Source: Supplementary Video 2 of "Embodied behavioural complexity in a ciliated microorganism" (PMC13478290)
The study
The authors use high-speed imaging of live, freely behaving Pterosperma (a single-celled marine alga with a cell body of about 10 µm and four very long cilia) to ask how the shape changes of the cilia relate to the behaviour of the whole cell.

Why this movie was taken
It illustrates cilia and cell body in each of three behaviours the authors call Swim, Reorient and Stop. Cells are unlabelled and untreated, in differential interference contrast (40x objective for Swim and Reorient, 63x for Stop), recorded at 1000 frames per second, 10-20 µm above the glass. The file appears to join separate clips at different magnifications; their order and boundaries are not stated. A clock in ms is printed (0 ms in the first frame, 196 ms in the last) and probably restarts with each clip. Scale bar 20 µm. The red line in the last frame is not explained; it is presumably the tracked path of the cell body.

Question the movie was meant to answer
What do the cilia and the cell body do during each behaviour, and how do the behaviours differ?

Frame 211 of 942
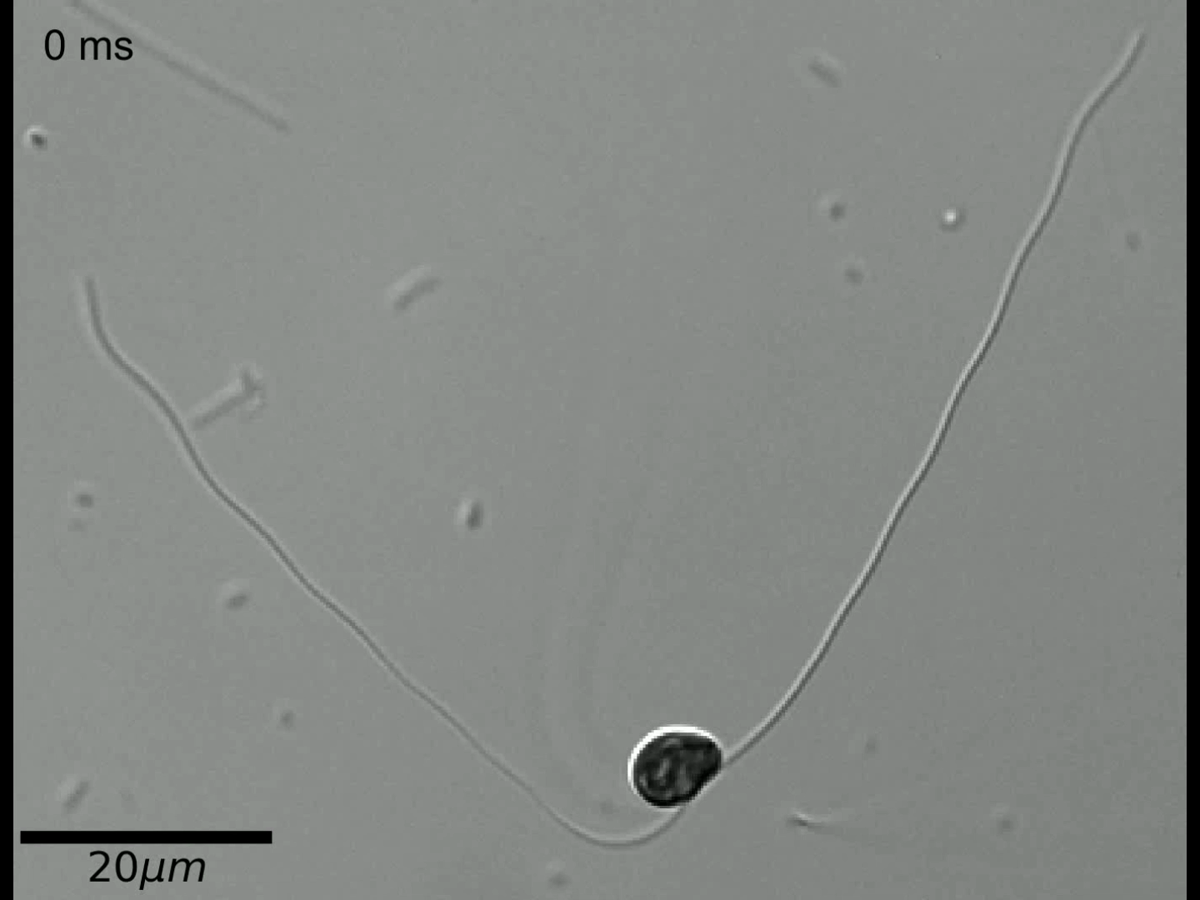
Pterosperma is a single-celled green alga that moves with four cilia many times longer than its body. In cilia generally, dynein motors slide the microtubule doublets of the axoneme, and structural constraints turn that sliding into travelling bends. At this scale viscosity dominates and the cell cannot coast, so the combined shapes and timing of the cilia set whether it advances, turns or halts. The experiment asks how these shapes map onto Swim, Reorient and Stop; switching between them probably involves calcium or membrane-voltage signals, which are not measured here.

The clip is titled Stop. At 0 ms the cell holds two cilia splayed in a wide V, each about 65 µm long against a body of roughly 7 µm. Both appear to arise from the same side of the body: one leaves directly, while the other hooks around beneath it before extending away, so most of its curvature lies near the base. Farther out, both are nearly straight with shallow undulations, which could be small travelling waves or a resting shape. Between them, two faint curved traces leave the body side by side and diverge, so they are probably the other two cilia, lying out of focus. All four cilia would then be held apart and extended; one frame cannot show whether they move.

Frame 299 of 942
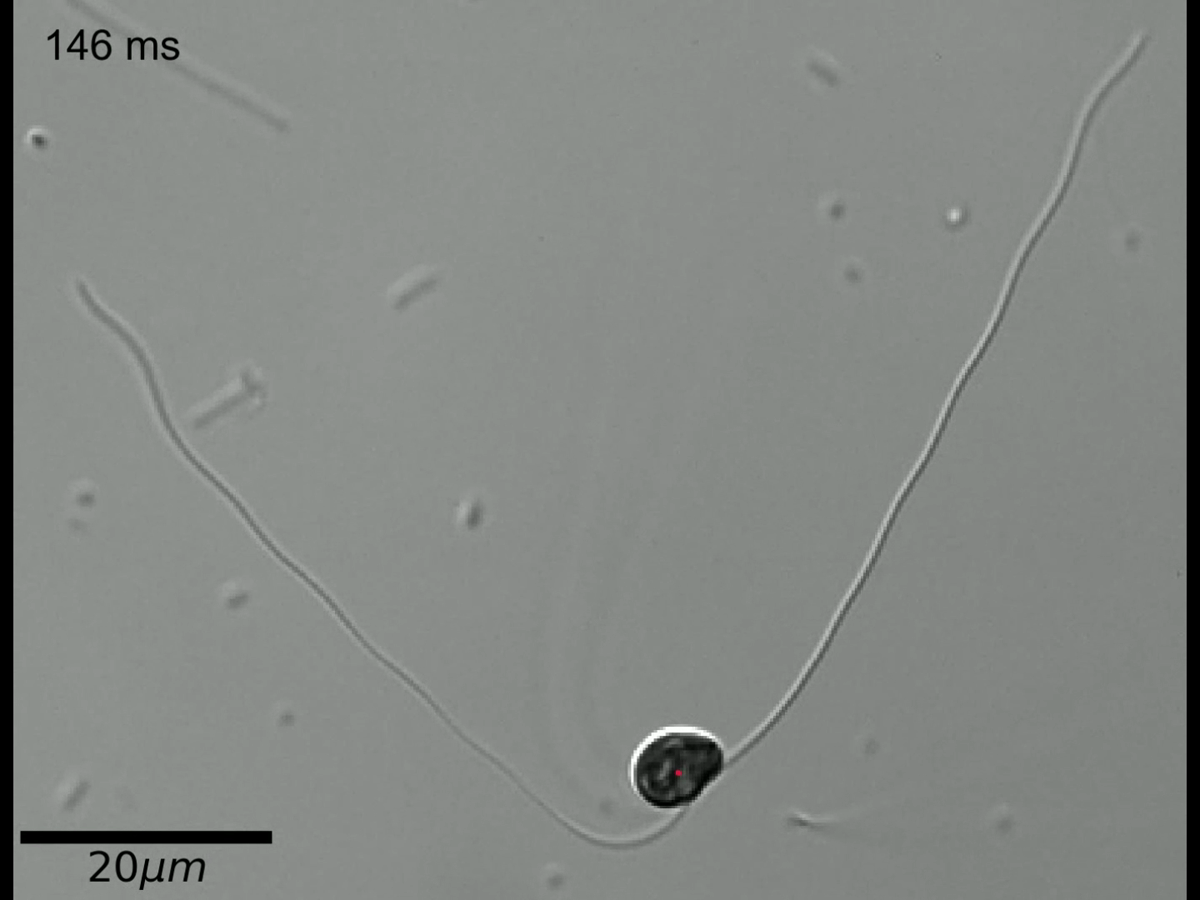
The cell is in a Stop, but its cilia are not switched off. Over 146 ms the body neither advances nor turns, and the tracking mark in it stays a dot. Both sharp cilia keep their wide V and the curved base beside the body. Small bends nevertheless travel along each of them from base toward tip, and the tip of the cilium that hooks beneath the body swings across and back by about 1 µm. The shallow undulations are therefore travelling waves, not a fixed resting shape.

The steady, one-way progress of regularly spaced bends suggests that dynein is still driving the axonemes; thermal jitter would not pick a direction. Thrust from a wave at this scale falls steeply as its amplitude falls, so such shallow waves probably push very little, and the splayed cilia may partly cancel each other. The long, extended cilia also add drag. The faint, out-of-focus cilia keep their place too, so the whole visible posture is being held.

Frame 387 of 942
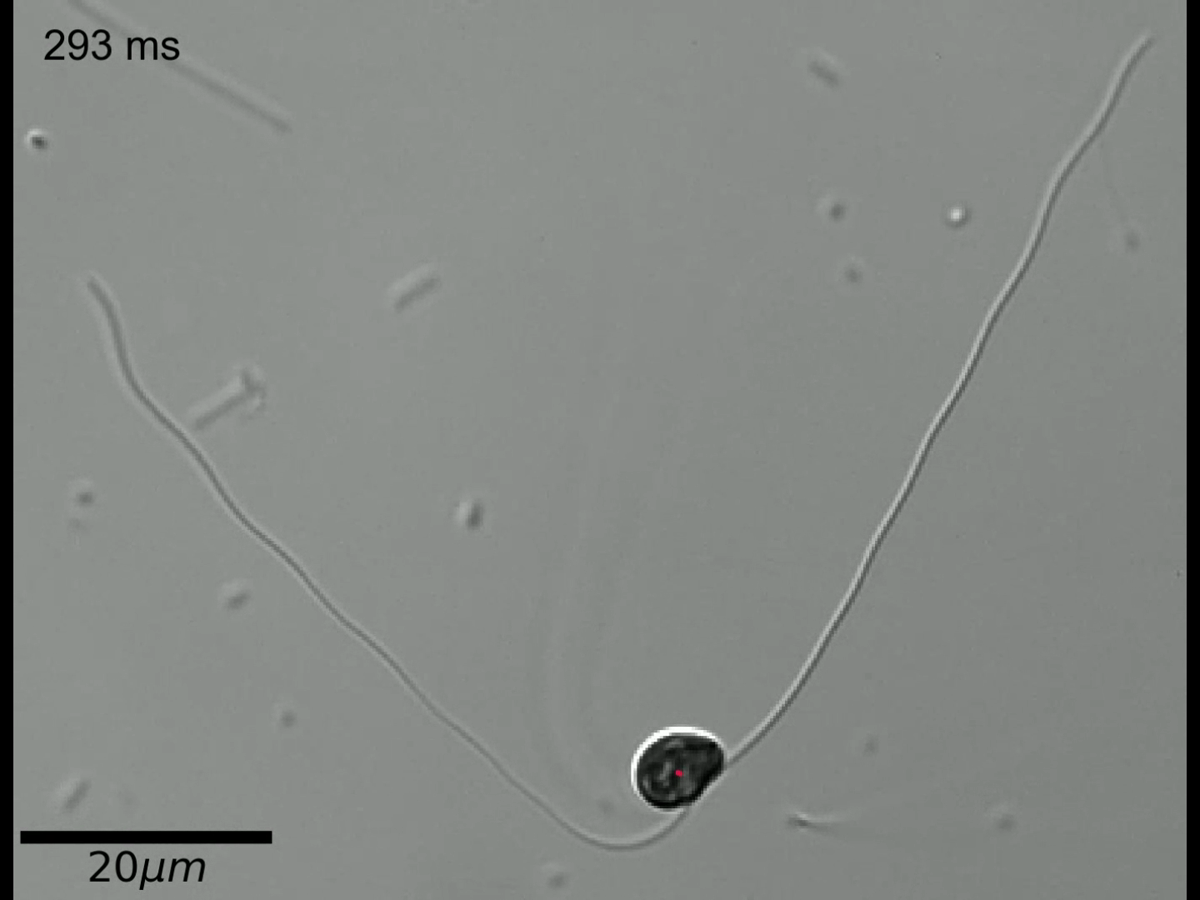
The Stop persists through 293 ms, with both visible cilia rippling while the body neither advances nor turns. Their bends form short waves, roughly 9–12 µm from one bend to the next of the same sense, so each cilium carries several at once. Sideways pushes along a cilium would then largely cancel, which probably helps explain why the body does not rock.

The motion is rhythmic and slow. On the hooked cilium a new bend reaches the same place about every 110 ms, while on the directly emerging cilium bends follow one another every 60–100 ms, less regularly. The two cilia are therefore not locked in step, as if each axoneme were running its own oscillator. A related alga, Pyramimonas octopus, also stops with a still body and flagella that keep oscillating by about a micrometre [PMC7616082].

The curved region nearest the body stays smooth and almost fixed while bends shift farther out. The axoneme may therefore hold a steady basal curvature, setting the V, with small oscillations superimposed on it.

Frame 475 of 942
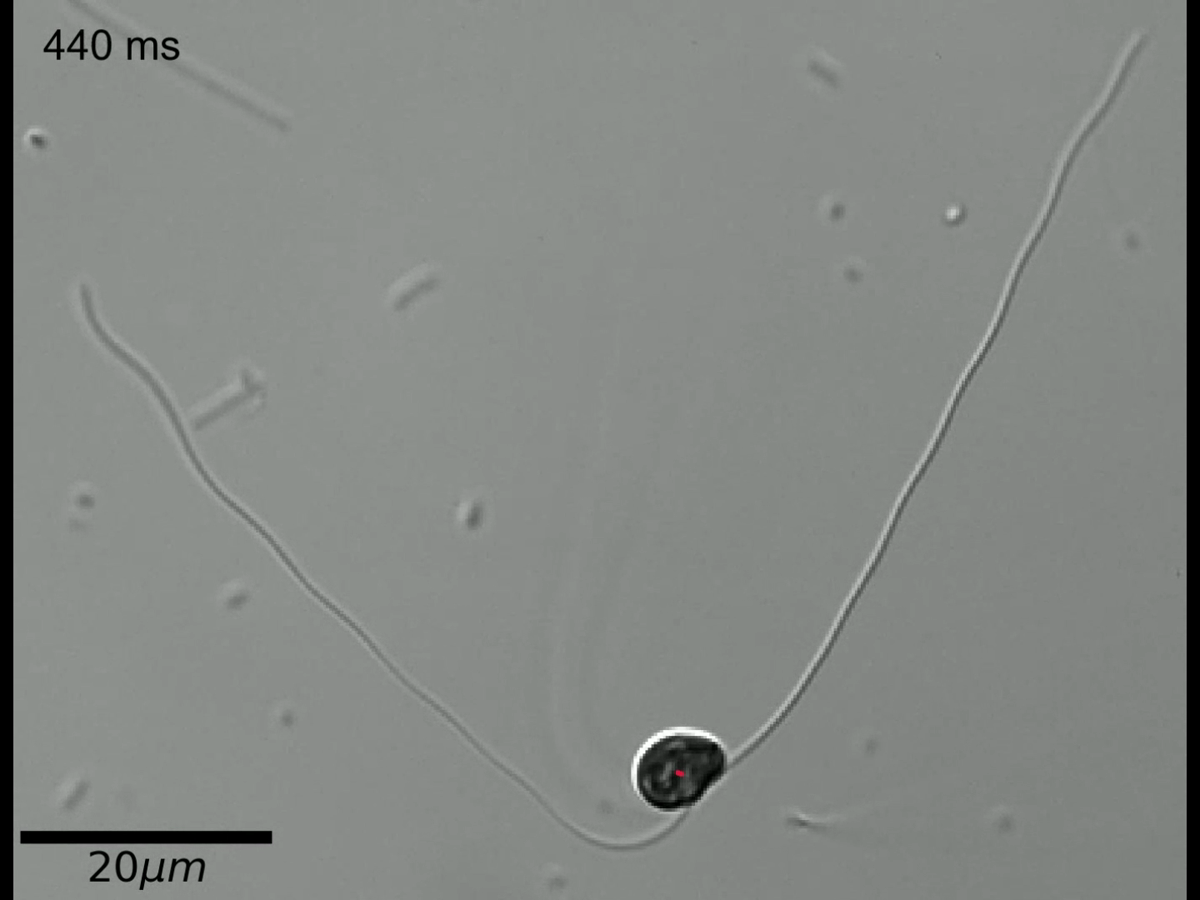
The Stop continues to 440 ms, and the waves on the cilia still produce almost no net movement. The tracked path of the body has lengthened only from a dot to a dash of about 0.5 µm, slow enough to be passive drift or tracking error.

The waves are not uniform along the cilium. On the one that hooks beneath the body, bends measure about 0.4 µm side to side nearer the base and more than 1 µm in the outer third, growing as they travel tipward. The fixed base and free tip could produce this, as could dynein activity that builds toward the tip; the shapes alone cannot separate them. The tip is swung fully outward near 347 ms and fully back near 407 ms, then heads outward again at 440 ms. This keeps the cycle close to 110 ms, so the slow rhythm is sustained and not a brief flicker.

The out-of-focus cilia also seem to change shape slightly, so rippling may extend beyond the two sharp cilia. Keeping the axonemes active might let the cell restart quickly, but no restart has been seen.

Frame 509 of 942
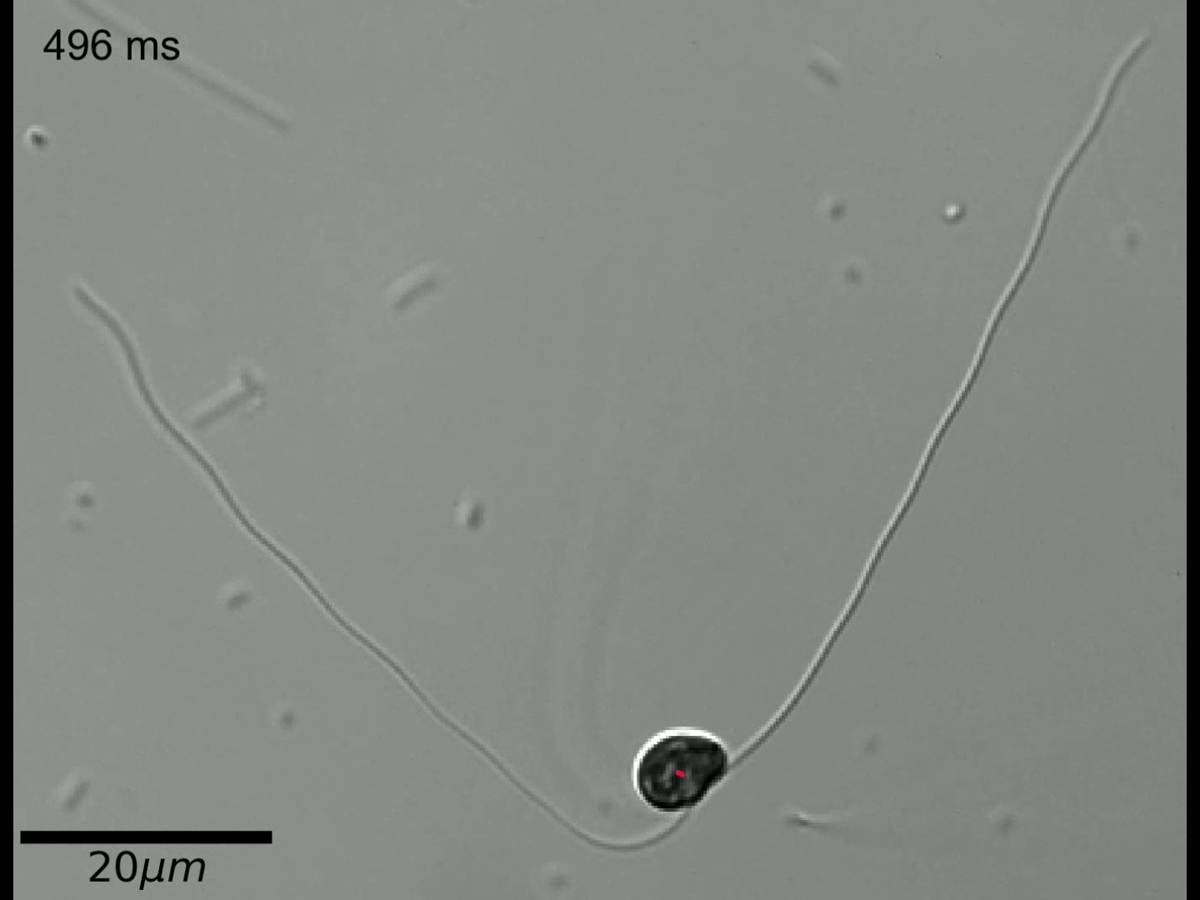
The Stop continues to 496 ms, and slow bends keep travelling along both sharp cilia from base toward tip. On the hooked cilium, a steep segment in the outer part shifts steadily tipward by about 5 µm in 56 ms, close to half a wavelength. Over the clip its waves run at roughly 85–110 µm/s along most of its length and faster near the tip, with one cycle every 110 ms or so. The tip reaches its next outward extreme near 450 ms, on schedule. The other cilium's waves run the same way at a slightly higher, less regular rate.

Such a progression would fit dynein activity switching sides along the axoneme. Base-to-tip waves on a smooth cilium would push the body away from the tips, yet it barely moves, so these slow, shallow bends probably generate little thrust. The V posture is unchanged.

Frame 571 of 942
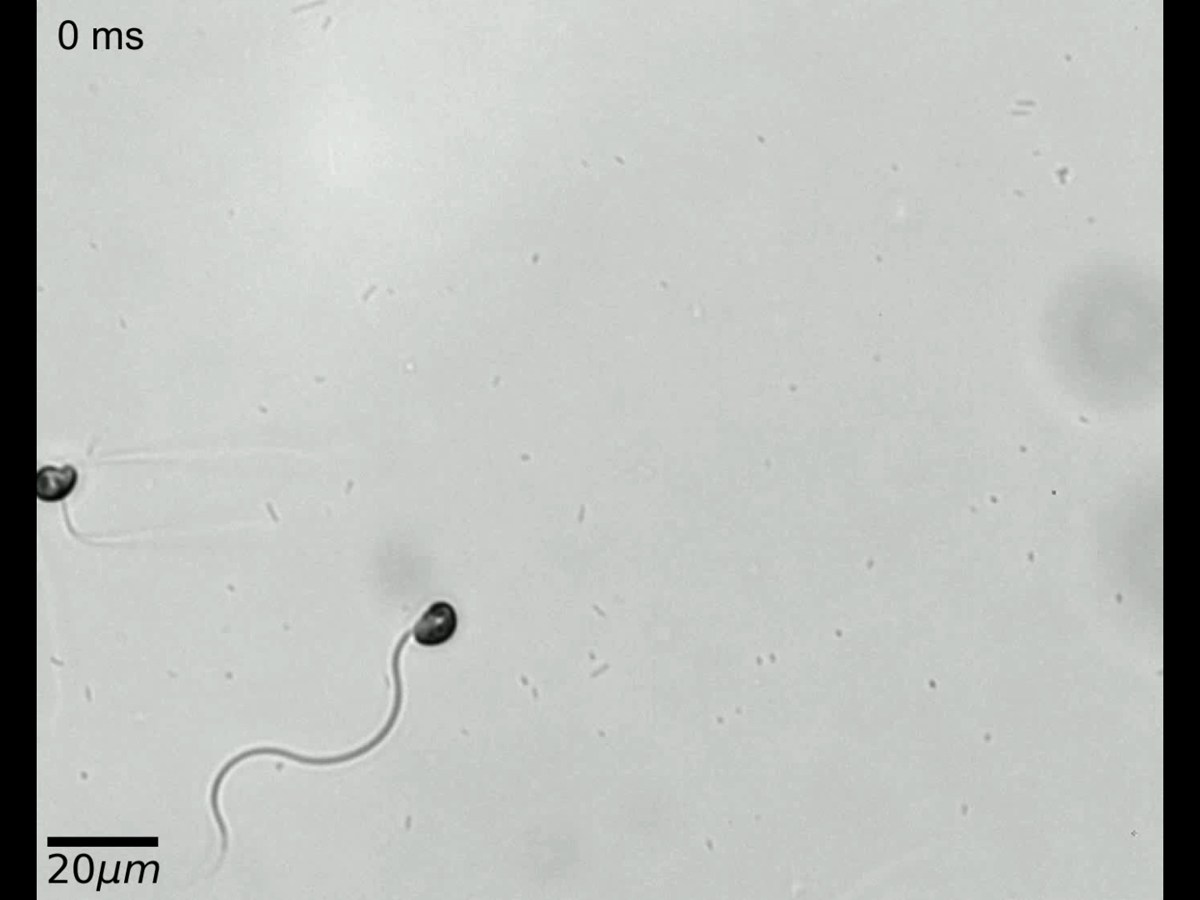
This is a new Swim clip with different cells, so it does not show the stopped cell restarting. At 0 ms the cilia of the central cell are shaped quite differently from the Stop: a single visible strand, roughly 70 µm along its curve, leaves one side of the body and forms deep S-shaped bends instead of a wide V. Opposite bends lie about 30 µm apart along it, so it carries little more than one large wave, where the stopped cilia each carried several short, shallow ones.

Fewer, deeper bends should push more strongly because their sideways forces cancel less. The strand also looks thick, so several cilia may be lying together and bending in unison, though the individual cilia are not resolved and others could be out of focus. If bends travel from base to tip, the body should be pushed ahead of them, but one frame cannot show direction.

A second cell nearby has straighter, separated cilia, one hooked near its base, resembling the Stop posture.

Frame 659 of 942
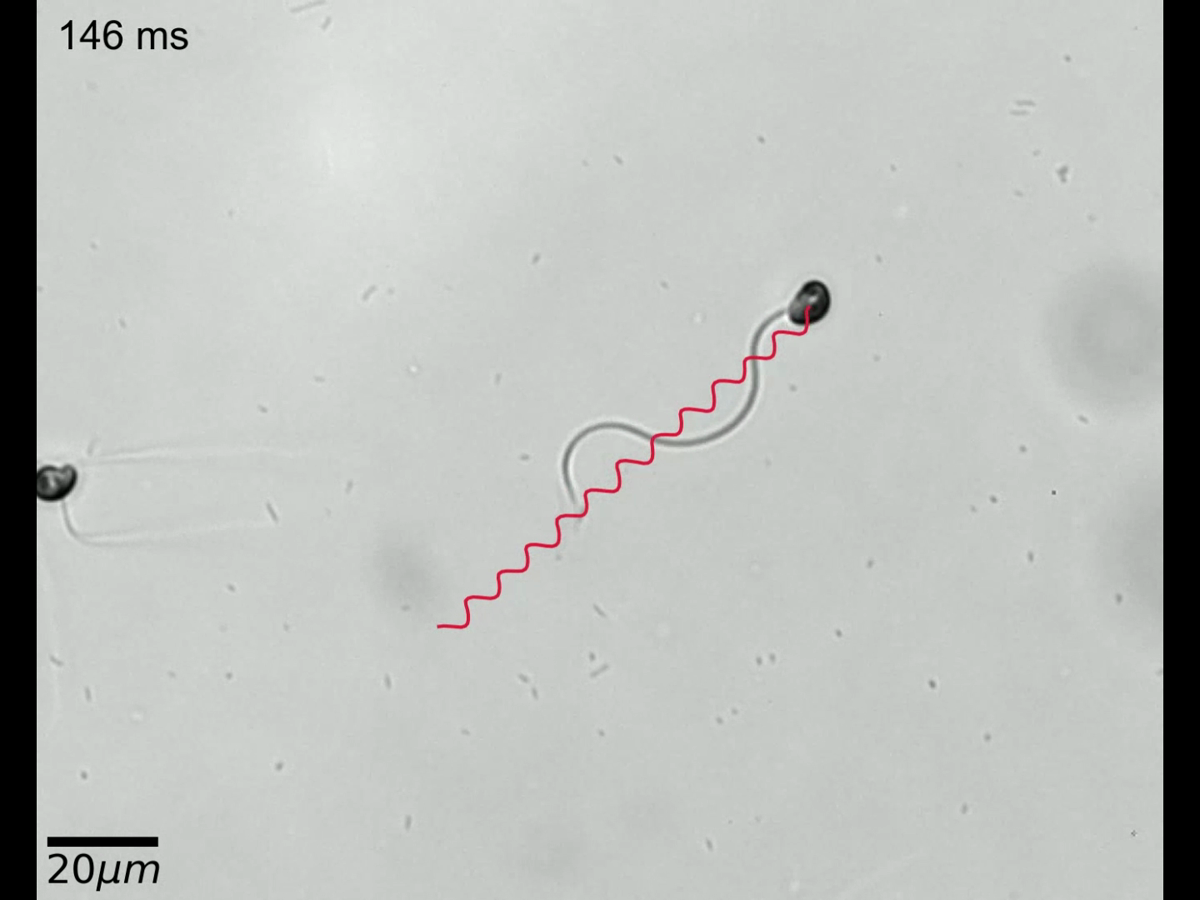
The cell is swimming body-first, pushed by the bent ciliary strand trailing behind it. It covers about 90 µm in 146 ms, roughly 600 µm/s, along a nearly straight course, while the second cell stays in place with its Stop-like posture, so bulk flow is not carrying the swimmer.

The body's path zigzags about twelve times, implying one beat every 12 ms (roughly 80 Hz) and about 7 µm gained per beat. Each beat's sideways force probably rocks the body, but alternating sides cancel and leave it on course. Successive shapes 3 ms apart show new bends arising beside the body and running toward the tip, about 9–10 µm at each step, or close to 3 mm/s. These base-to-tip waves push water behind the cell, as expected for forward motion ahead of a smooth cilium.

The strand stays single throughout, strengthening the case that several cilia beat together, probably aided by hydrodynamic or basal coupling. The large bends and a beat several times faster than the slow Stop ripple would explain the greater thrust.

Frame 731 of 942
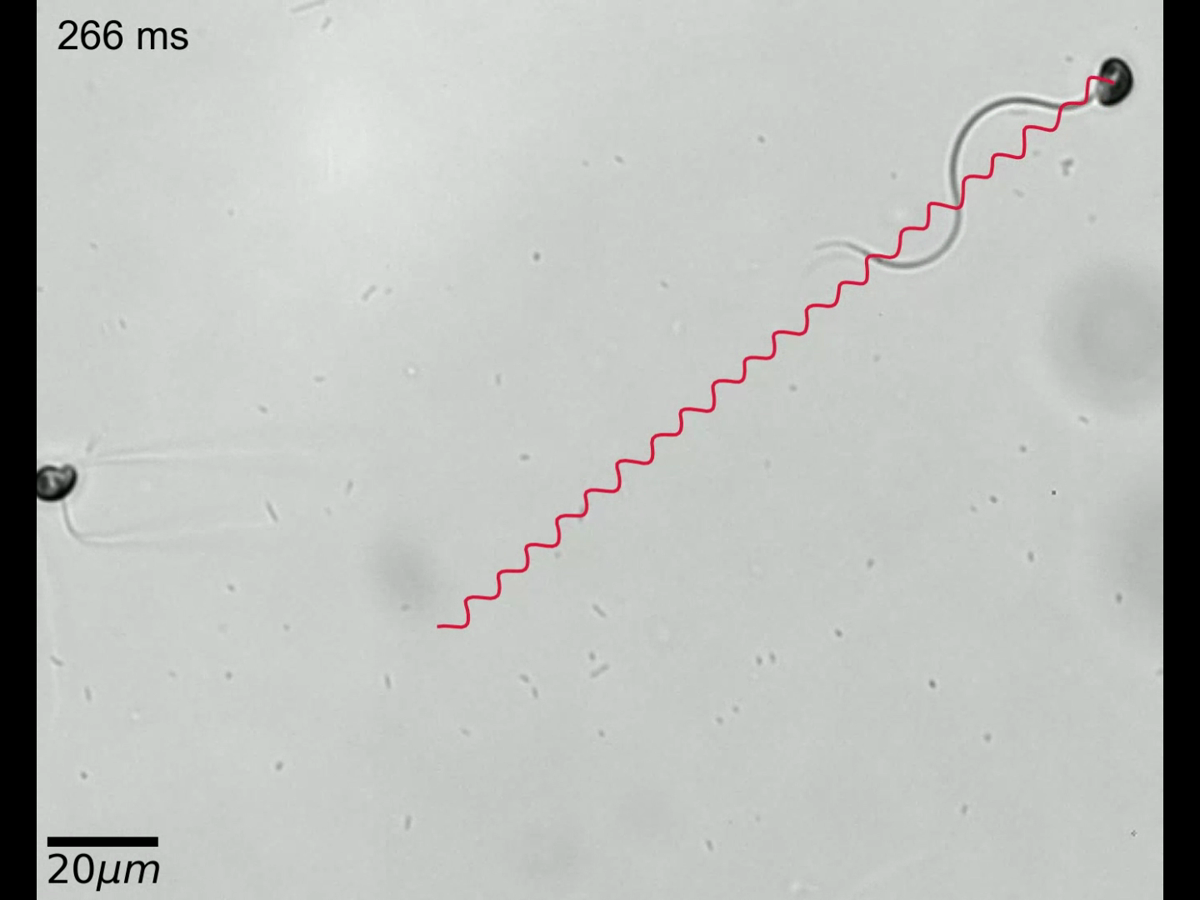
The swimming cell holds one stable, powerful beat, and its body keeps moving ahead of the trailing cilia. It covers about 67 µm in 120 ms (roughly 560 µm/s), and the path adds some nine or ten zigzags, so the beat remains near 80 Hz. The course veers by only about 5°, which suggests that left and right pushes stay almost balanced.

Each beat gains about 7 µm, while one wave spans roughly 35–40 µm. The cilia therefore slip through the water, advancing the cell by only about a fifth of a wavelength per beat, as expected for thin filaments under viscous drag. Views 20 ms apart, about 1.6 beats, alternate between near-opposite shapes, matching the rhythm of the path.

The strand now thins and separates into faint lines near its tip, strengthening the case for several bundled cilia; some fading could be loss of focus. The neighbouring cell remains in its Stop-like posture.

